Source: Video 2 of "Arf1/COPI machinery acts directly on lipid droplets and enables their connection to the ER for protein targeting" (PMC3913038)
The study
The authors ask how the Arf1/COPI coat machinery, best known from vesicle trafficking, affects lipid droplets (LDs, oil stores covered by a phospholipid monolayer) and the proteins on them, using Drosophila S2 cells, mammalian NRK cells and in vitro reactions.

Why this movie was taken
It belongs to the in vitro reactions. LDs purified from Drosophila S2 cells were incubated with purified, fluorescently labelled Arf1 (Cy3) and coatomer (COPI, Alexa 647) plus GTPγS, a GTP analogue that cannot be hydrolysed. The buffer was filmed by fluorescence microscopy; there are no intact cells. Red: Arf1. Green: COPI. Blue: MDH, a dye for LDs (the main text says BODIPY, the captions MDH). Single panel. The channels were taken one after another with short delays, so a diffusing object can appear at a shifted position in each colour. The printed clock runs from 61 to 99 s; no scale bar is visible in the frames supplied.

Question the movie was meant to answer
What is present in the buffer of this reaction, which of the three labels does it carry, and how does it move?

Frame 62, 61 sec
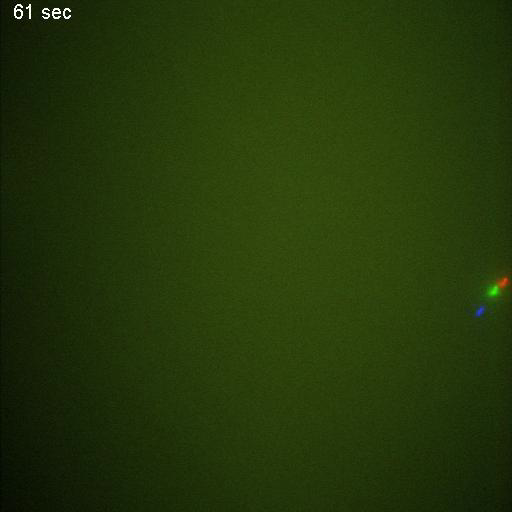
This cell-free reaction contains lipid droplets from S2 cells, which are oil cores under a phospholipid monolayer, mixed with the small GTPase Arf1 and the coatomer complex COPI. On Golgi membranes, GTP-loaded Arf1 inserts its myristoylated amphipathic helix into the bilayer and recruits coatomer, which curves the membrane into a vesicle; GTP hydrolysis then lets the coat fall off. GTPγS blocks that last step, so any coat assembled here should persist. The experiment asks whether the same machinery acts on a monolayer, and whether the buffer holds particles carrying coat and oil together. A bud from a monolayer would be expected to enclose oil rather than water.

At 61 s most of the buffer holds no resolvable particle, only a haze that probably includes unbound Arf1 and COPI. Near one edge, Arf1, COPI and the lipid dye each give one compact spot, in a row. The spots are similarly elongated roughly along that row, which suits one mobile particle carrying all three labels, caught at successive positions as the channels were exposed in turn. Three separate particles remain possible until the labels are seen travelling together. The particle's origin is not shown, and without a scale bar its size is unknown.

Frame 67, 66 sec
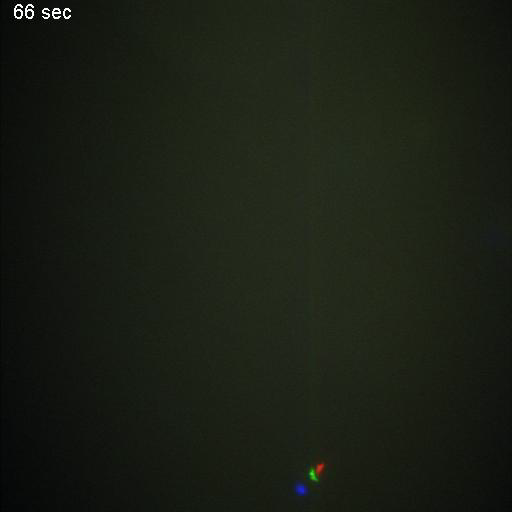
The three labels travel as a unit, which strongly favours one particle carrying Arf1, COPI and lipid dye over three separate ones. Over five seconds the trio crosses much of the field, keeping the order Arf1, COPI, dye along its path, as expected if one moving object was exposed for each label in turn. In most seconds the dye lies about twice as far from COPI as COPI lies from Arf1, which suggests a longer pause before the dye exposure. The coat signals stay with the oil signal throughout, consistent with a GTPγS-locked coat, although five seconds is too short to show that hydrolysis is blocked.

Free diffusion alone would make the path turn back on itself. Instead the particle keeps one heading at a fairly steady pace, slowing somewhat at the end, so buffer flow is probably carrying it. Each label is about one and a half times longer than wide, and its long axis turns: along the path at 61 s, different in each label at 64 s, and across the path at 65 s, when Arf1 looks forked. A motion streak would stay along the path, so the particle is probably an elongated or lobed object tumbling as it drifts, perhaps joined droplets or one droplet with uneven coat; Brownian steps during each exposure may add to this. The flickering haze does not show protein depletion. A coated droplet from the original preparation, an aggregate or dye spillover between channels remains possible.

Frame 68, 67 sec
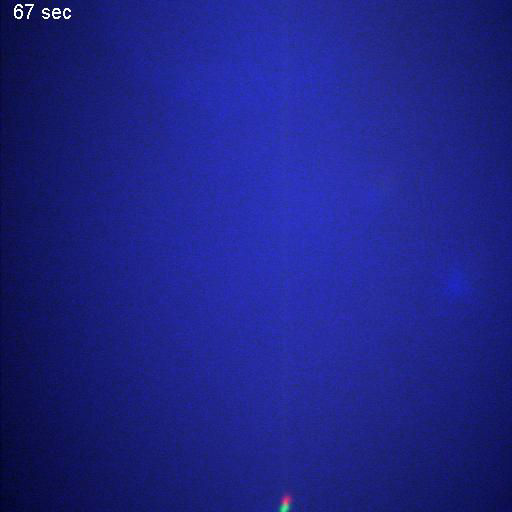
The particle carrying Arf1, COPI and oil is drifting out of view. It keeps its heading, and its Arf1 and COPI spots now lie at the field's edge, still in exposure order. The dye exposure comes last, so its missing spot is most simply explained by the particle having already crossed the edge, and there is no sign that the coat has separated from the oil.

The sudden dye haze across the buffer is probably contrast rescaled once the brightest dye object left, since oil or dye release would hardly fill the field evenly within a second.

The rescaling also brings out two dimmer particles. A blurred dye-positive object on the far side, probably out of focus, was already a faint smudge at 66 s and has moved along roughly the same heading as the trio, a little faster, which supports buffer flow. A weak COPI patch lies just behind its dye, with Arf1 at the limit of detection, so it probably carries coat as well. Nearer the middle of the field, a fainter object shows Arf1, COPI and dye in exposure order, a likely second particle with all three labels.

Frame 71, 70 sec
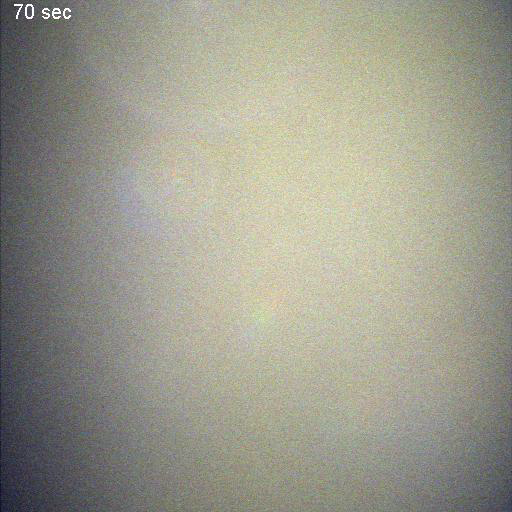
The buffer holds more than one particle carrying Arf1, COPI and oil dye. With the brighter trio gone, a fainter, blurred one can be followed from 67 to 70 s, its labels again lying in exposure order along its path. The dim dye-positive object is coated too: at 68 s patches of Arf1 and COPI trail its dye in the same order. The ringed object shows its ring in all three labels, each shifted slightly along the drift. These repeats make a chance meeting of separate objects still less likely, though dye spillover is not excluded.

All three drift along the same heading, so bulk flow is carrying them rather than diffusion or any coat-driven motion. The ringed object moves only about half as fast as the two blurred particles in each second, so it probably lies in a slower layer of fluid. Its ring changes size and sharpness within a second around a central spot, so it is probably the diffraction pattern of a defocused particle, not a membrane vesicle. The dim object fades into the background by 70 s, probably through defocus.

Haze now fills all three channels, which supports contrast rescaling over release of oil or coat; unbound Arf1 and COPI probably contribute.

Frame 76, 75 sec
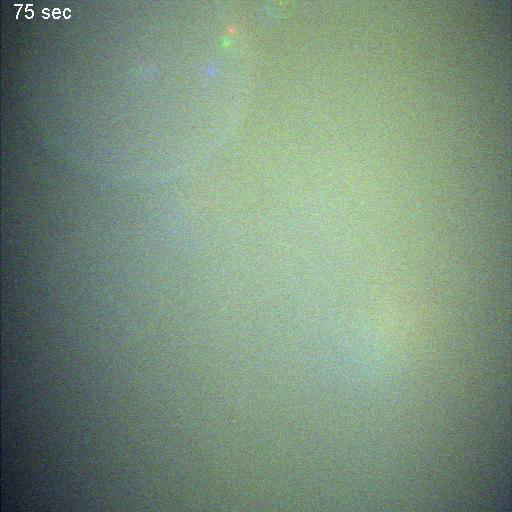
The flow keeps bringing in particles that carry Arf1, COPI and oil dye, so the first trio was not a rare object. A blurred one enters from 72 s and a sharp one from 74 s, both with labels in exposure order, and dye, imaged last, leads. A third, much dimmer one passes the large ring. The sharp particle's dye spot advances farther in a second than its labels are spread, so the exposure delays can explain the gaps without the coat leaving the oil. Spillover between channels would travel the same way and remains possible.

The sharp and blurred particles share a heading and roughly similar speed, as expected for bulk flow. A large ring around a faint central spot follows at only about a third of that speed from 71 to 75 s, too persistently for Brownian steps, so it is probably a defocused particle in a slower layer of fluid. It shrinks by only about a tenth, so the size-change argument made for the ring at 70 s hardly applies to it. Its ring appears in all three labels, however, which suggests another particle carrying coat and oil.

The dye haze and then the Arf1 haze dim as each sharp spot enters, which favours contrast rescaling over protein loss.

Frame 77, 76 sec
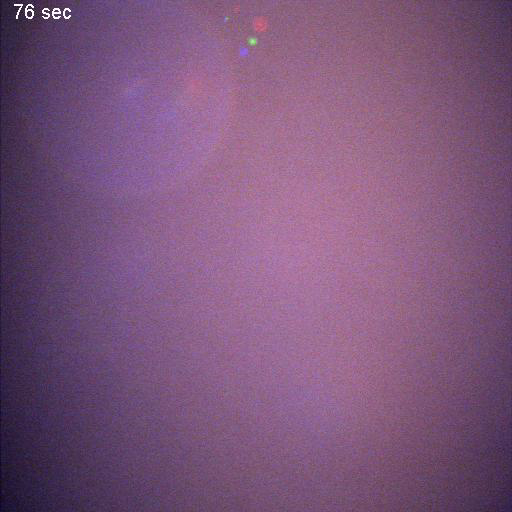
The flow is delivering another particle that carries Arf1, COPI and oil dye, and it follows the path of the earlier sharp one. It is most likely the smudge at the field's edge at 75 s, now fully in view with its labels in exposure order. Its Arf1 spot is broader than its COPI and dye spots, probably because it moved toward focus between exposures rather than because the coat proteins differ in extent.

The earlier sharp particle has probably blurred out of focus: a diffuse Arf1 patch lies just ahead of its last dye position, where the flow should have taken it, with faint COPI and then dye patches farther along the path. All three labels therefore probably remain, and the dimming is no sign of uncoating. Two tiny spots, Arf1 and then COPI, suggest a smaller coated particle close behind, with its dye content uncertain.

The ringed object drifts the same way, more slowly and at similar size. COPI haze drops across the whole buffer as a bright COPI spot enters, again favouring contrast rescaling over coatomer depletion.

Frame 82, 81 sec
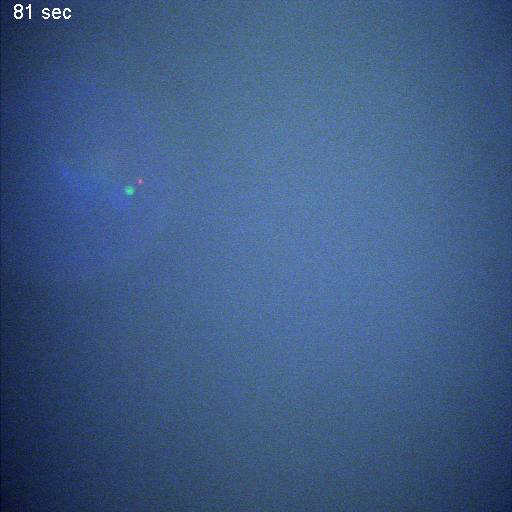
The coat stays with the oil on each particle that can be followed. The leading particle, only a set of faint patches at 76 s, comes back into focus by 78 s with Arf1, COPI and dye in exposure order, so it had not uncoated; it then blurs toward the field's edge. The particle behind it keeps all three labels through 80 s. At 78 and 79 s its Arf1 and COPI nearly coincide, and at 78 s they form matching rings, which supports both proteins sitting on one object.

At 81 s its Arf1 is tight, its COPI broader and its dye only a smear, the reverse of 76 s. It is probably leaving focus during the exposures, not losing oil. A third, blurred trio follows from 77 s, gains on this particle every second and draws level with it by 80 to 81 s.

All share a heading, so flow still dominates, but the blurred trio is faster and the ringed object again clearly slower than the focused particle. Layers of fluid at different depths are probably moving at different speeds, with Brownian jitter varying the label spacing. The ringed object shows its ring in all three labels and offset traces at its centre, so it is probably another such particle, far out of focus. GTPγS-locked coats fit this persistence, but no GTP comparison is shown.

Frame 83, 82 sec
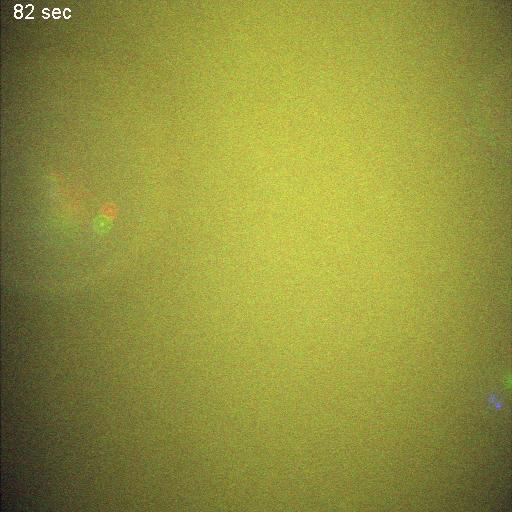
The coat persists on the particle that was blurring at 81 s. Its Arf1 and COPI now form neighbouring rings of similar size, farther along the same heading, which supports the earlier reading that it was leaving focus rather than shedding coat. Its dye is no longer detectable, but this does not establish oil loss. The blurred particle ahead still carries offset Arf1 and COPI smears, and its Arf1 smear has an oblique shape like the dye smear at 81 s, as expected if both labels mark one object.

The flow is probably bringing in another coated oil particle at the opposite edge, where a cut-off COPI spot trails dye. Its Arf1, exposed first, would still have been outside the field. The dye appears as two adjacent specks, perhaps paired small oil particles or one defocused object.

Dye haze falls everywhere as this bright dye enters, while Arf1 and COPI haze rises as their sharp spots blur, again favouring contrast rescaling over coat release.

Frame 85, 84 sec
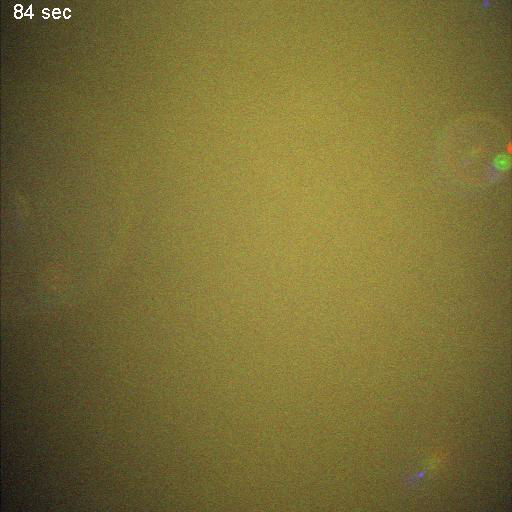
The flow has brought the edge particle fully into view, confirming that it carries Arf1 as well as COPI and oil dye. At 83 s its labels lie in exposure order, and by 84 s the trio has moved farther along the same heading. Its coat signals have dimmed and blurred while the main dye speck stays tight, so focus probably changed between exposures, although some coat loss cannot be excluded. The second, weaker dye signal keeps beside the main speck but changes orientation, perhaps two joined oil particles tumbling.

Another bright coated particle enters at 84 s, with Arf1 cut off at the edge, COPI forming a small ring and faint dye beyond. The larger ringed object beside it has offset label traces at its centre, again suggesting a defocused coated particle. A dye-only spot at another edge may simply have arrived after the coat exposures.

The particle seen as paired rings at 82 s drifts on, its rings broadening and fading, as defocus predicts. The oblique Arf1 smear ahead of it may have been two overlapping particles, which weakens the earlier shape-based match.

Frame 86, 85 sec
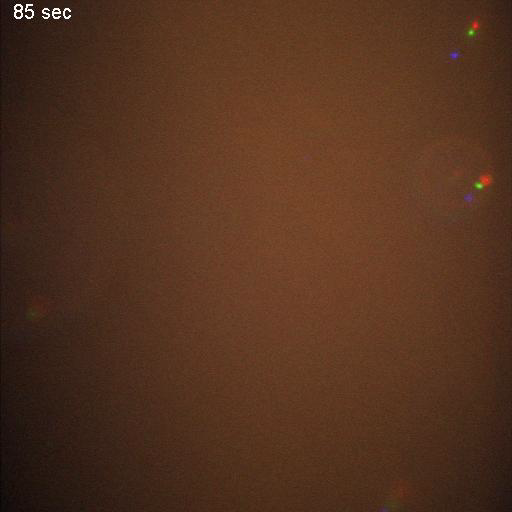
The flow has carried the dye-only spot at the edge fully into view, and it proves to be another particle with Arf1, COPI and oil dye. Its dye advances farther in one second than its three labels are spread, so at 84 s its coat exposures would have come while it was still outside the field, as suggested.

The particle that showed a COPI ring at 84 s now has a compact COPI spot, while its Arf1 is broader. Ring and spot are thus probably one coat seen at different focus. Likewise, the fading ringed particle on the far side regains more compact Arf1 and COPI patches, favouring defocus over coat loss. The particle leaving the field keeps all three labels, though blurred.

The large ringed object moves nearly as far this second as the sharp particle beside it, and the new trio travels almost twice as far as either. A single second mixes Brownian steps with flow, so this says little about fluid layers. It does not bear on the earlier, larger ring, a separate object that lagged well behind its neighbours for many seconds. COPI haze drops as compact COPI spots appear, again suggesting rescaling.

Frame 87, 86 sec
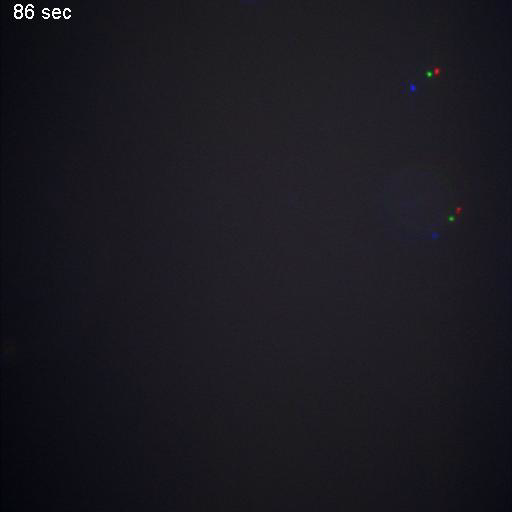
The flow keeps carrying coated oil particles, and both sharp ones hold Arf1, COPI and oil dye together for another second. In each, the gap from COPI to dye is more than twice that from Arf1 to COPI. Two independent particles sharing this pattern points to a longer delay before the dye exposure, not to coat pulling away from oil. The lower particle's Arf1, broad at 85 s, is compact again, supporting a focus change rather than any rearrangement of Arf1.

The two particles' speeds are now closer, so the twofold difference at 85 s was probably partly Brownian, but the upper one still travels farther. The large ringed object, now mainly a faint dye disc, has covered somewhat less ground than the lower particle since 84 s. Fluid layers of different speed with Brownian steps on top would fit this, although two seconds cannot establish it. The blurred particle on the far side reaches the edge, and a dye smear of unknown coat status appears at another.

Arf1 and COPI haze collapses across the buffer as the Arf1 spots sharpen, again fitting contrast rescaling rather than protein depletion.

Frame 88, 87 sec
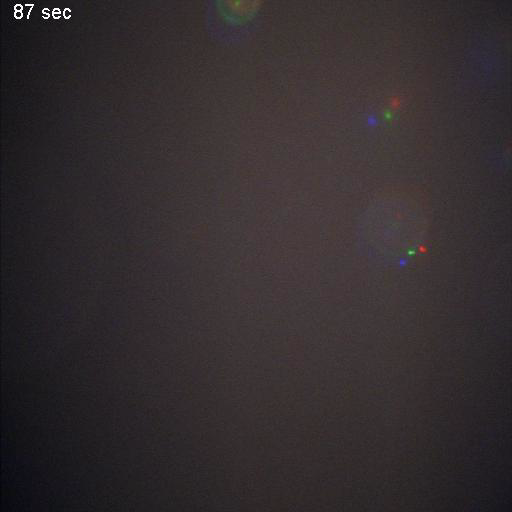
The drifting ringed object now looks like another particle carrying Arf1, COPI and oil dye: faint centres for all three labels are offset in exposure order along the drift, as in the sharp particles. This supports the earlier hints that it is coated but far out of focus. The dye smear at the field's edge, whose coat status was unknown, also proves coated, entering as a ringed object with an Arf1 disc and a COPI ring around a central spot, dye leading. Two more dye smears arrive at another edge, one beside a trace of Arf1.

Both sharp particles keep their coat and move along the same heading at similar speed, as flow predicts. The lower one, upstream of the ring's centre at 85 s, has now overtaken it, so the ringed particle probably rides in slower fluid. The COPI-to-dye gaps have shrunk to little more than the Arf1-to-COPI gaps. Because the dye gap has been the longer one in most sharp trios since 61 s, a longer dye delay remains the best explanation, and this frame's shrinkage is probably Brownian. The upper particle's Arf1 softens, probably from defocus, and the field-wide haze rises too quickly and evenly to suggest coat release.

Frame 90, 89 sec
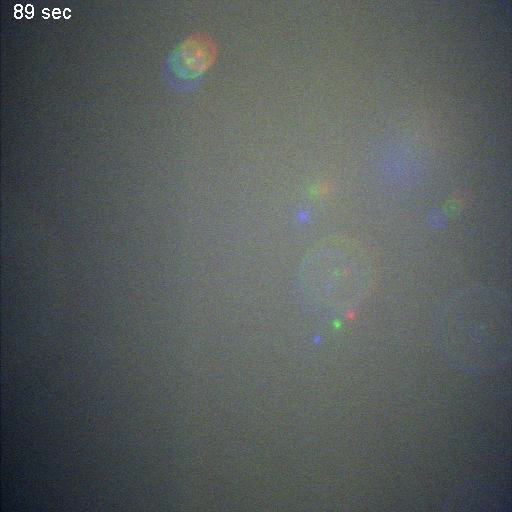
The flow delivers more coated oil particles, and those already in view keep their coats. The edge smear that had only a trace of Arf1 at 87 s is now fully inside, with an Arf1 patch, a small COPI ring and a dye disc in exposure order. The ringed particle that was entering shows similar-sized, overlapping Arf1 and COPI rings with offset dye, as one defocused object would. The broader dye smear is coated too: at 88 and 89 s diffuse Arf1 and COPI patches trail its dye in exposure order, spread out by strong defocus. Another large, faint ring reaches the edge.

Both compact particles, the large ring between them and the broad smear hold the same heading, but the smear is fastest and the ring slowest. Particles on different sides of focus thus seem to ride in fluid layers of different speed. The upper particle's labels bend off a straight line, probably through Brownian steps, and its Arf1 and COPI soften with defocus. COPI-to-dye gaps lengthen again in several particles at once, as a longer delay before the dye exposure predicts. Haze rises first in the dye channel, then in all three, again fitting rescaling rather than release.

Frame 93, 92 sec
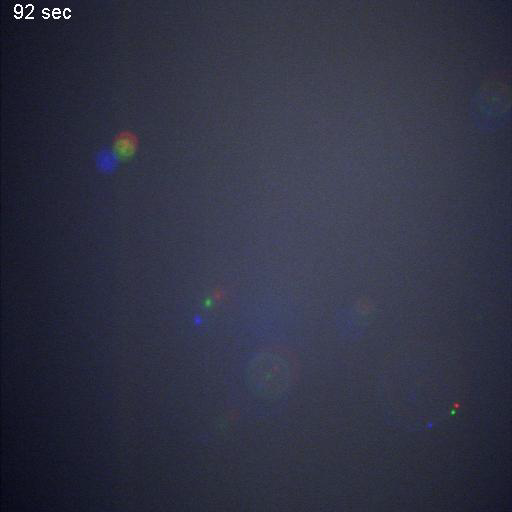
The coat stays with the oil as particles pass through focus. Beside the edge, the particle that showed a small COPI ring at 89 s tightened to compact Arf1 and COPI spots with dye by 91 s, then blurred, so its fading COPI at 92 s need not mean uncoating. The leading ringed particle and the large ring both shrink around their centres, strong support for defocused particles rather than vesicles, while the lower compact particle blurs. All this could reflect one shared axial drift, from tilted flow or focus change, with particles starting on opposite sides of focus. Speed goes with focus as well: the ringed particles are slowest, the compact ones faster and the broad smear fastest, as depth-dependent flow would give.

The flow brings in another coated particle, at first a COPI ring, now sharp Arf1, COPI and dye; a faint ring follows elsewhere. COPI-to-dye gaps exceed Arf1-to-COPI gaps in three particles, supporting the longer dye delay. The broad dye smear still has diffuse Arf1 and COPI behind it at 90 s, then thins out. COPI haze rises field-wide, then falls as a sharp COPI spot enters, again fitting rescaling.

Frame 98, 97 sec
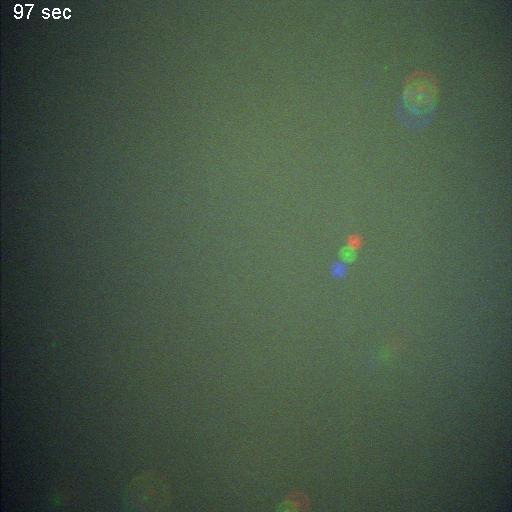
The leading coated particle proves not to be a uniform shell. As its rings collapse and it reaches focus, its Arf1 and COPI break up at 95 s into adjacent specks beside one compact dye spot. At 96 s the Arf1 specks have turned by roughly a right angle, as tumbling would produce, just before the particle leaves the field. It could be a cluster of small coated oil particles or one droplet with patchy coat, and I cannot tell which. The forked, turning coat of the first particle at 65 s fits the same idea, so "one particle" may sometimes mean a small cluster. The coat and dye patterns differ, which weakens dye spillover as an explanation, although focus may also change between exposures.

The faint edge ring shrinks steadily to a compact trio, firm evidence for a defocused coated particle. A newcomer carrying all three labels widens into rings meanwhile, as a shared axial drift predicts on the opposite side of focus. Flow still carries everything along one heading.

COPI haze rises field-wide after the sharpest particle exits, again fitting rescaling. At least two tiny COPI specks appear at 97 s. The clearer one has faint Arf1 behind it and faint dye ahead, in exposure order, so it is probably a very small or dim particle with all three labels; the other has Arf1 but no detectable dye.

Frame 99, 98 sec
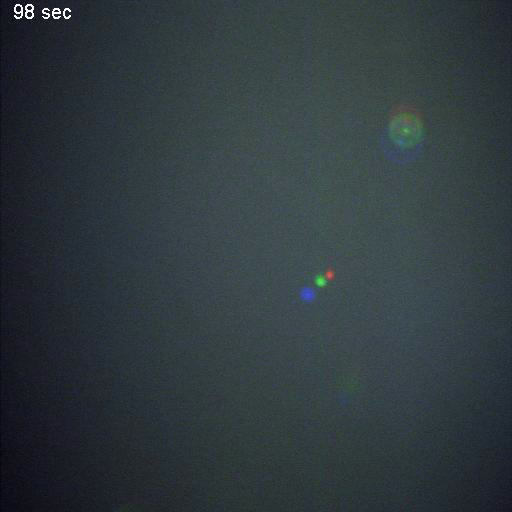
The flow carries the coated oil particles onward, and the compact one still has Arf1, COPI and oil dye in exposure order. Its COPI tightens from a small ring to a spot and its Arf1 narrows too, so it is moving closer to focus with its coat intact. Each of its labels advances farther in this second than the three are spread, so exposure delays still account for the gaps between coat and oil.

The large ringed particle behind it covers a similar distance but barely changes size, so this second adds little support for a shared axial drift. Its dye ring is wider than its COPI ring, probably because the wavelengths focus at different depths; it need not mean that oil extends beyond the coat.

The faint particle ahead keeps a blurred COPI patch and a dye spot that is more compact than a second ago, while its Arf1 barely clears the background. Labels sharpening and fading at different moments suit a focus change between exposures better than uncoating. Those at the edge have essentially left. The tiny COPI specks cannot be followed into this second. COPI and Arf1 haze drop field-wide, again fitting rescaling.

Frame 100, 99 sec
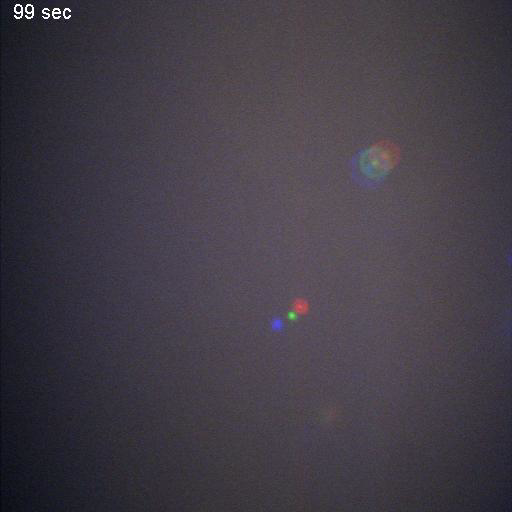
The coated oil particles keep their Arf1 and COPI to the last frame, with flow still carrying them. The compact trio and the large ringed particle behind it move almost the same distance along the same heading, so most of this motion is shared drift. In the compact particle, COPI tightens to a spot while Arf1 widens into a small ring with a bright centre. Focus probably changed between exposures, so the simple approach to focus I inferred at 98 s does not hold. The large ring shrinks only slightly.

The faint particle ahead now shows an Arf1 trace, so its fading was not complete coat loss. Two dim dye signals appear at the upstream edge, coat status unknown. Arf1 haze rises as its spot blurs, again fitting rescaling.

Overall, the buffer holds many mobile particles carrying coat and oil dye. The movie does not show them budding from larger droplets, so COPI-driven formation remains an inference, and their size is unmeasured.

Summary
Arf1 bound to GTP normally inserts into a membrane and recruits coatomer, and GTP hydrolysis later releases the coat (PMC5482573). Here GTPγS should lock that coat onto lipid droplet monolayers. The reaction buffer carries a stream of particles bearing Arf1, COPI and oil dye. One crosses the field from 61 to 67 s, fainter and sharper ones follow from 67 to 81 s, and several are in view together from 84 to 97 s. Two clear ones remain at 99 s. Each followed particle keeps its labels in exposure order along a shared heading, so bulk flow dominates, with Brownian jitter superimposed. Speed goes with focus: large rings are slowest, compact particles faster, and broad blurs often fastest, so fluid layers at different depths probably move at different speeds. Particles broaden into rings and tighten again as they pass through focus, and coat signals that fade often return, so fading alone does not show uncoating. The first particle (61 to 66 s) and another at 95 to 96 s show lobed, turning coats, so some may be clusters or unevenly coated droplets. Background haze changes fit contrast rescaling, with no sign of mass release of coat or oil.

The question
The buffer contains many small mobile particles, and those that can be followed, including dim and defocused ones, carry Arf1, COPI and oil dye together. They drift along one shared heading, mainly carried by flow. The labels appear side by side because the particles move between exposures, with dye usually about twice as far from COPI as COPI is from Arf1, as a longer delay before the dye exposure would give. The spans 61 to 66 s, 85 to 89 s and 97 to 99 s show this best, and the overlapping rings at 89 and 99 s support one object carrying all three. The movie answers which labels are present and how the particles move fairly clearly, but identity only partly. Earlier reconstitution work reported that COPI buds 60-nm lipid droplets (cited in PMC4232254), so budded droplets are a reasonable candidate. This movie shows no budding, size or reaction without Arf1, COPI or GTPγS, so it cannot distinguish newly budded droplets from small coated droplets already in the preparation. Dye spillover is unlikely but not formally excluded.

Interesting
1. Two particles show substructure. The first is elongated in every label and turns between exposures, although other particles moving as fast look round at 86 to 88 s, so motion blur is not enough. Another breaks into adjacent Arf1 and COPI specks beside a compact dye spot (95 to 96 s). The coat might tether small droplets into clusters, or sit in patches on one droplet. A single 60-nm droplet would be too small to show lobes by light microscopy. I am moderately sure of the substructure, unsure of its cause. Simultaneous multicolour imaging and cryo-electron microscopy would separate these.

2. Nearly every oil particle that can be scored carries coat, even the dim object at 68 s and the broad smear at 88 to 90 s. Coating may be efficient on small droplets, or coating may be what generates them. Confidence is moderate, because signals cut off at the edges cannot be scored and spillover is untested. Particle counts and coating fractions with Arf1, coatomer or GTPγS omitted would test this.

3. Tiny COPI specks appear near 97 s. The clearest has faint Arf1 and dye at the positions the exposure delays predict, while another has Arf1 but no detectable dye. They may be the smallest coated droplets, or coat aggregates with little or no oil. Confidence is low, since they could not be tracked. Running coatomer and Arf1 without droplets, and imaging immobilised particles, would distinguish these.

